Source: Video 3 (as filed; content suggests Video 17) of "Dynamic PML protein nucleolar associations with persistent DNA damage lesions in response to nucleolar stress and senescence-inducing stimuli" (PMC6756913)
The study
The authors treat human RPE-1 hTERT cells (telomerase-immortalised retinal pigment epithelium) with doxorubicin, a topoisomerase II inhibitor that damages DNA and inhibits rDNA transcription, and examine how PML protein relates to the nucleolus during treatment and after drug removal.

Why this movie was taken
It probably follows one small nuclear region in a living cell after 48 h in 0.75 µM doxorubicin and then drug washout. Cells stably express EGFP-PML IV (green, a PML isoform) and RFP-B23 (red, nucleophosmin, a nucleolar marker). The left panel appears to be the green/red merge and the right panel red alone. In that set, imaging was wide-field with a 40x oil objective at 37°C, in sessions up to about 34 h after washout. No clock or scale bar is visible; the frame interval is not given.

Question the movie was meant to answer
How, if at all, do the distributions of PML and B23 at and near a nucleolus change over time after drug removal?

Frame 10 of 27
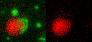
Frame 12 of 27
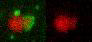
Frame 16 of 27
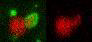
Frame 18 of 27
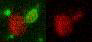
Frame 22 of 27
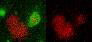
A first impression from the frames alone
Part of the nucleolus buds into a PML shell, separates, and keeps its B23. Frames: a B23 shoulder fills the hollow of the PML shell by frame 10 and becomes a projecting lobe by frames 12-16. Its bridge narrows around frames 17-20. From frames 22-23 a dark gap separates it from the parent, and B23 stays inside a rounding PML shell to frame 27. Established: B23 normally exchanges quickly between nucleoli and nucleoplasm, and similar PML-nucleolus-derived structures are described in doxorubicin-treated RPE-1 cells. Inference: B23 that stays concentrated after separation needs something inside to bind it, or a B23-holding phase. The piece is therefore probably a transferred nucleolar subcompartment, not B23 caught by chance.

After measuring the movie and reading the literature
PML shell pinches off a piece of nucleolus
In the one event filmed, after a DNA-damaging drug is washed out, a nucleolar lobe capped by PML protein narrows and becomes a small round body that still holds the nucleolar protein B23, the event the source paper already shows in Supplementary Figure 7C as the birth of a PML nucleolus-derived structure.

Two tests that would matter most cannot be run on this file: photobleaching, to ask whether B23 in the bud is held or exchanging, and a 3D stack, to prove separation. So the mechanism is untested, and everything below concerns one event in one nucleolus.

Cells recovering from doxorubicin restart ribosomal RNA synthesis. Here a nucleolus marked by B23 gains a PML crescent on one side, pushes a lobe into it and appears to release that lobe. The lobe is real: at frame 12 red there is 95, against 16 (at most 33) at the same distance on the nucleolus's other sides. At frame 10, the first reader's starting point, it is not above nucleolar blur (93 against up to 97). The neck then dims from 98% of lobe brightness at frame 16 to 34% at 21 and 15% at 23. From frame 21 the gap signal is what blur between two close bodies would give, so no bridge is needed. That test is weak, because it also fails to detect the visible neck at frames 19-20.

B23 stays concentrated to the last frame at about half the parent's peak. It is not perfectly steady: bud peak dips to 82 at frame 22 and returns to 97-123, and the parent also varies. A brighter PML body nearby carries little red when clear of the nucleolus, so leakage from green is not the cause.

None of this is new. Supplementary Figure 7C prints this very event, starting 3.5 h after washout and lasting 2.9 h, and the text calls it the whole cap-fork-PML-NDS cycle, Video 17. Figure 5A prints another. Figure 3D shows B23-filled PML rings beside nucleoli in 3D. The final panels of 7C show the body touching the nucleolus again, so the gap may be temporary.

The reader's inference is partly supported. B23 and DHX9 accumulate selectively, and DHX9 accumulation falls to roughly 15% without PML, which favours active retention. But fibrillarin, Nopp140, PAF49 and UBF are largely missing, which speaks against simple transfer of a whole nucleolar compartment. The nearest other paper opened places ribosomal DNA in or on the rim of these bodies.

None of five other movies opened shows a genesis event, and only one was two-colour. Left as new: brightness and neck measurements of a single published event.

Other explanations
1) Separate body rotating into view: about 3%. PML builds up from little in f1-4 and the lobe grows out of a continuous red body. No 3D stack of this event.
2) Thin bridge remaining at f27: about 15%. Gap signal in f21-27 fits blur alone, but the same test cannot see the visible neck at f19-20, and the last panels of Supplementary Fig 7C show the body touching the nucleolus again. Would not change the PML-NDS identity.
3) Green bleed-through: under 2%.
4) B23 originally trapped versus freely exchanging at equal partition: undecidable without photobleaching; about even.

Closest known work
Nearest: PMC6756913 (source; opened): the same event and reading. Left as new: only the neck and bud-brightness measurements of this one event.
PMC11466457 (eLife 2024, same cell line and drug; opened): restates funnel-to-PML-NDS conversion; finds rDNA and DJ loci inside or on the rim of PML-NDS and argues damaged rDNA is separated from the active nucleolus. The passages read rest on fixed cells and cite the 2019 live imaging.
PMC4786410 and PMC5827731 (not opened; abstracts): NPM1/B23 phase separation, a generic reason for a B23-holding phase.

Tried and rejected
Bleed-through, saturation and repeated frames: rejected. Nucleolar blur as the source of the lobe: rejected from f11-12, not rejected at f10. Residual bridge in f21-27: not needed, not excluded (a check was a failed first run). Watershed share before f16 and PML rim/core ratio: discarded as unsound. A second genesis movie could not be opened (limit). Searches that could show B23 photobleaching in PML-NDS found none, weak evidence as they cover open titles and abstracts. Cannot be run here: FRAP, 3D, rDNA labels.

